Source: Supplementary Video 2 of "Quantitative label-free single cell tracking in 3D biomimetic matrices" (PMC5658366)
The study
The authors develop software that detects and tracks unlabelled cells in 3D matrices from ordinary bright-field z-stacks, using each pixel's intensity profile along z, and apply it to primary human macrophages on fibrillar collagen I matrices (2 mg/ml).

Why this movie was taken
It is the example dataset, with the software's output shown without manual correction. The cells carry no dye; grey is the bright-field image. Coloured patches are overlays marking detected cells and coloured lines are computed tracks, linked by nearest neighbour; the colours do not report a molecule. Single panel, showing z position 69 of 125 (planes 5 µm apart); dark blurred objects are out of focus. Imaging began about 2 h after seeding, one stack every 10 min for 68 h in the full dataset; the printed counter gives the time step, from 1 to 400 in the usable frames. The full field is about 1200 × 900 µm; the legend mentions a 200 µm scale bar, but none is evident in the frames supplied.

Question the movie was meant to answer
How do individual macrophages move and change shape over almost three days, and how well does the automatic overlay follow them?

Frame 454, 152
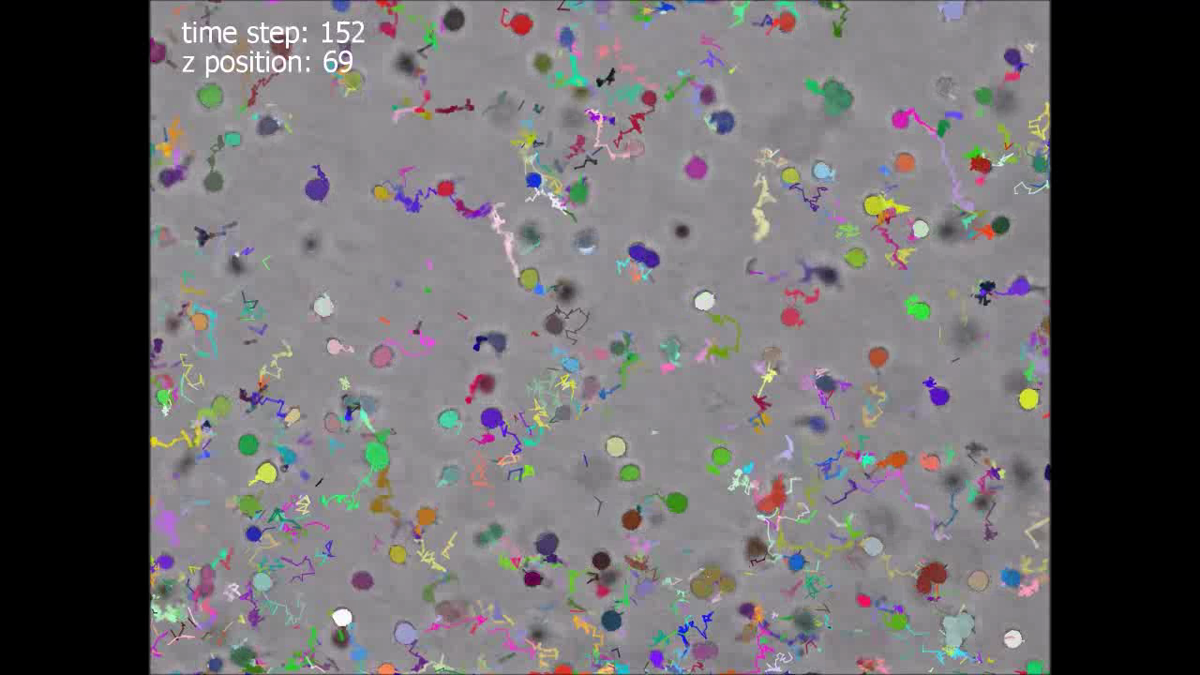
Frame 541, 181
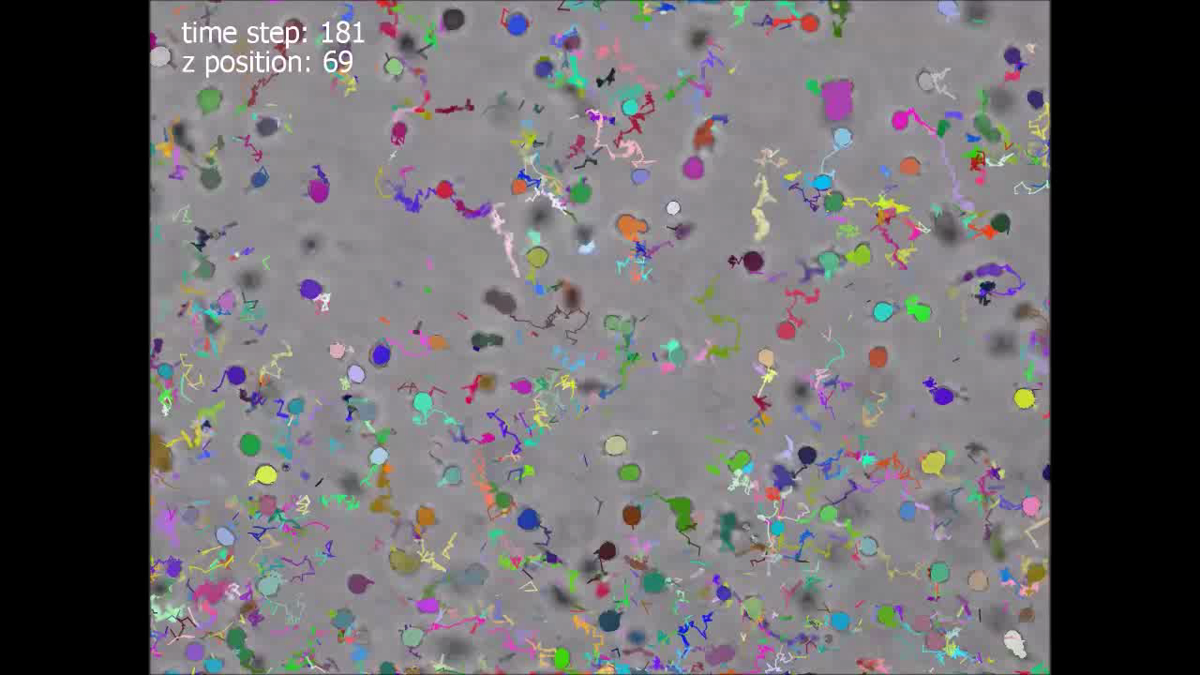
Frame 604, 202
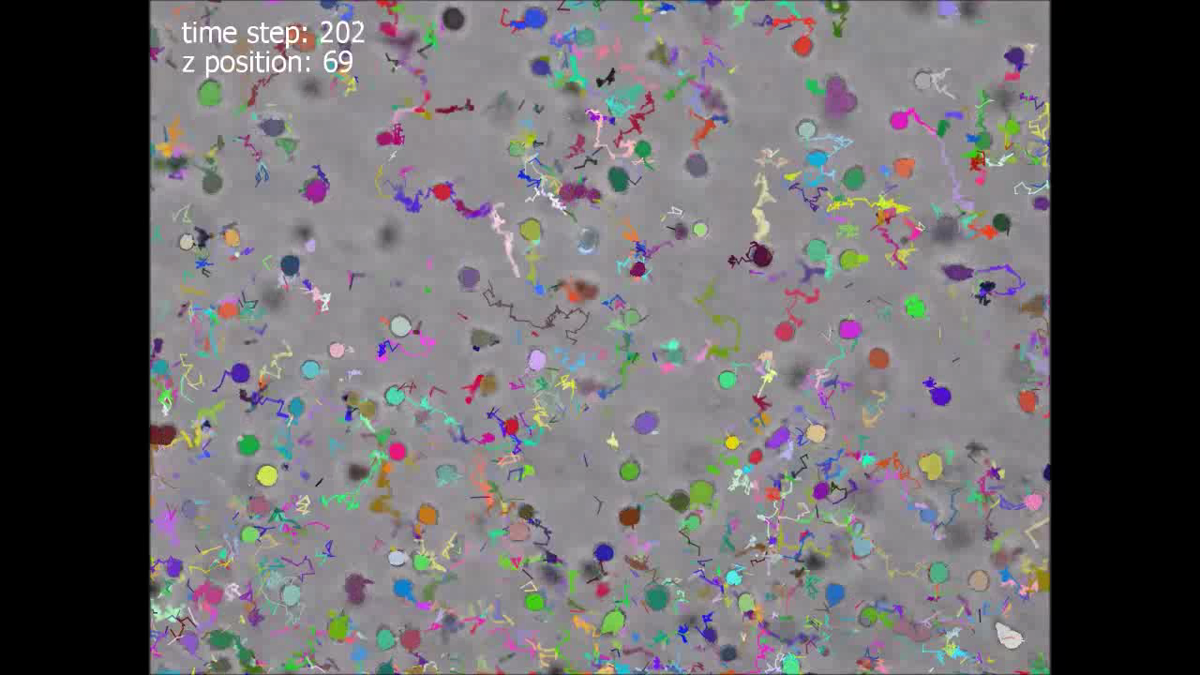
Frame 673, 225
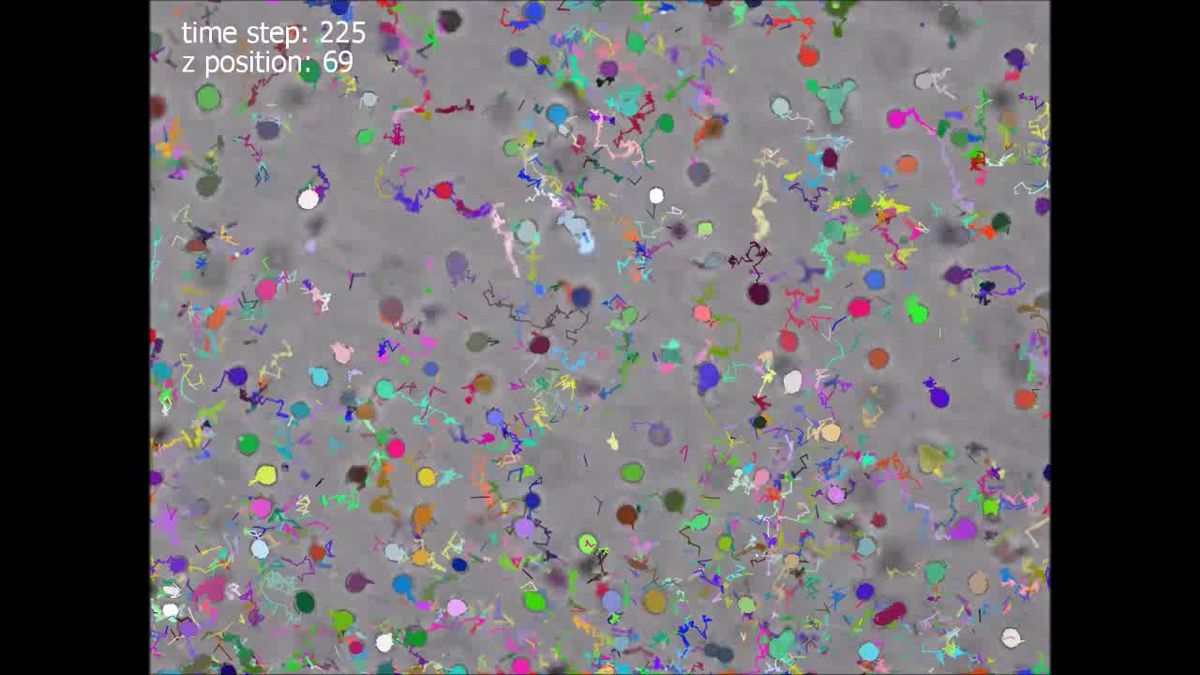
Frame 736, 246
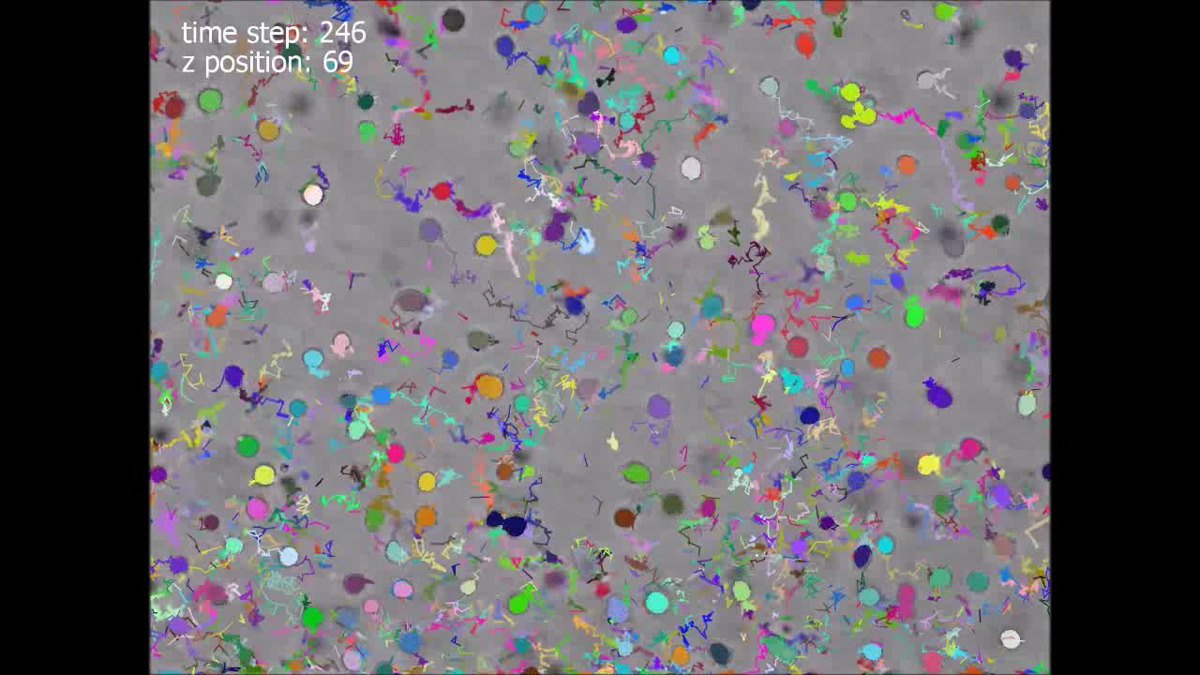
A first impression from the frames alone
A fast run onto a static body, its disappearance, then possible long arrest nearby. Seen: just before clock 152 a round cell covers roughly 100 µm in about 30 min and reaches a static elongated body. A larger round cell then occupies the site, and nothing elongated remains once it shifts about 30 µm. From about clock 207 to the end a round cell, probably but not certainly the same one, stays almost fixed near there. Known: macrophages are drawn to dying cells, engulf them, and can slow while processing a large meal. Inference: detection, clearance and post-meal arrest may all be present in one sequence; the late arrest is not covered in the notes.

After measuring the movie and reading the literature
Macrophage arrives, static body vanishes; no lasting arrest
In one event, a macrophage in a collagen gel dashed onto a small elongated body that had lain still for about 23 hours, and the body was gone once the cell shifted aside, which fits engulfment without proving it; the cell seen resting nearby until the end is a different one that was already there.

Macrophages clear dead cells, so a static body that vanishes under a visiting macrophage is expected biology. The question was whether this movie shows detection, clearance and long arrest in one cell. Uptake itself could not be tested: one plane, no label, an opaque overlay, and the decisive step between two frames.

What is seen is one event. An elongated body at (316,313) lay still for 139 steps, about 23 hours. A round cell that had hovered about 90 px away closed on it, covering 79 px, about 106 µm on the paper's stated scale, over t137-140. This precedes the reader's "just before clock 152". At t139 body and cell are separate; at t140 there is one rounder object. The body's dark rim is gone at t144 and in all 16 frames tested from t162 to t220.

Of two static bodies followed through cell contact, one was lost and one persisted. The second, at (682,231), was overlapped four times and reappeared each time, so loss can be told from cover, although those cells may lie at another depth. Two measurements count against uptake. Two smaller static objects left the plane without visible contact, so disappearance is not specific. The arriving cell's area rose about 20% at first but was not larger after t149, when overlay colours changed. I therefore hold engulfment at about 65%, with displacement or surface carriage as the main rival. Directed sensing is untested; one approach cannot show it.

The arrest does not hold. The pale-pink cell that stays nearby until the end was there from t106, 34 steps before the arrival, and is separately visible during it. The presumed engulfer moved the other way. It may be the lilac cell that hardly moves at about t226-288, but identity is lost in an overlap at t207-214.

The source paper does not discuss the event. Fig. 3A nevertheless plots it: a cyan body at 17 h, and at 34 h a cell in the same cyan whose track starts near the body's site. The tracker seems to have given the body's identity to the macrophage, so an inert object becomes the still first part of a cell track. The authors name wrong-cell linking as a general limit. In fly embryos, approach and uptake within minutes are documented and corpse burden did not change basal motility. What remains new is one probable, unlabelled human case and a modest tracking lesson.

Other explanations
(1) Body pushed out of plane or carried on the cell surface, about 20%. For: only z = 69 is shown; two small static objects leave the plane without visible contact. Against: no shadow at the old site after t144; surface carriage is not excluded.
(2) The body was a quiescent live cell that rounded up while the visitor left the plane, about 8%. For: the overlay keeps the body's colour on the round object. Against: 139 static steps and a change exactly at arrival; colour continuity is only nearest-neighbour linking.
(3) The fast run is two different cells, about 7%; this bears on the run more than on the body's loss. For: overlay colour changes at t139 and the last steps exceed a cell diameter. Against: one isolated object of similar area in each of 8 frames t132-139, with no competing in-focus cell in the gap.
(4) Late arrest caused by the meal: under 5% for the pale-pink cell, which predates the event; unproven for the lilac cell.
(5) The overlay created the event: rejected for the loss, because the grey rim itself vanishes. It does explain the shared colour, since the tracker gives the cell the body's identity at t140.

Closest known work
Nearest: PMC7612538 (passages opened). Drosophila macrophages migrate up to 8% of embryo length toward apoptosis, recruitment and uptake take about 5-7 min, and corpse burden did not affect basal motility. Same: approach and rapid clearance. Differs: labelled, fly, in vivo; it argues against a general post-meal arrest.
PMC7262594 (passages opened): wild-type fly macrophages migrate toward and envelop corpses with lamellipods, with cups often nearly as large as the cell body. Same: approach then envelop. Differs: fly, labelled.
PMC6397148 (passages opened): label-free tracking of neutrophils taking up Candida, where fragmented tracks lose contact history. Differs: other phagocyte and target; fragmentation rather than adoption of the target's identity.
PMC10952863 (search abstract only): review of efferocytosis in the fly embryo.
Left as new: one unlabelled, unproven human example in collagen, plus a tracker handing a static body's identity to the cell that reached it. Human studies were searched but not exhaustively.

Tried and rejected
Post-meal arrest by the pale-pink cell: rejected, it predates the event. Timing just before clock 152: rejected, t137-140. Second clearance at (682,231): looked like a merger at t174, but the body persists to t224. Small bodies at (379,333) and (532,333) vanished without visible contact: not counted as clearances, and counted against the specificity of disappearance. Lasting size gain: not supported. Automated tracking after t183 and areas after t149 were unreliable because track marks were picked up or overlay colours changed. The systematic static-object list was dominated by track marks, so no field-wide rate of clearance is given.

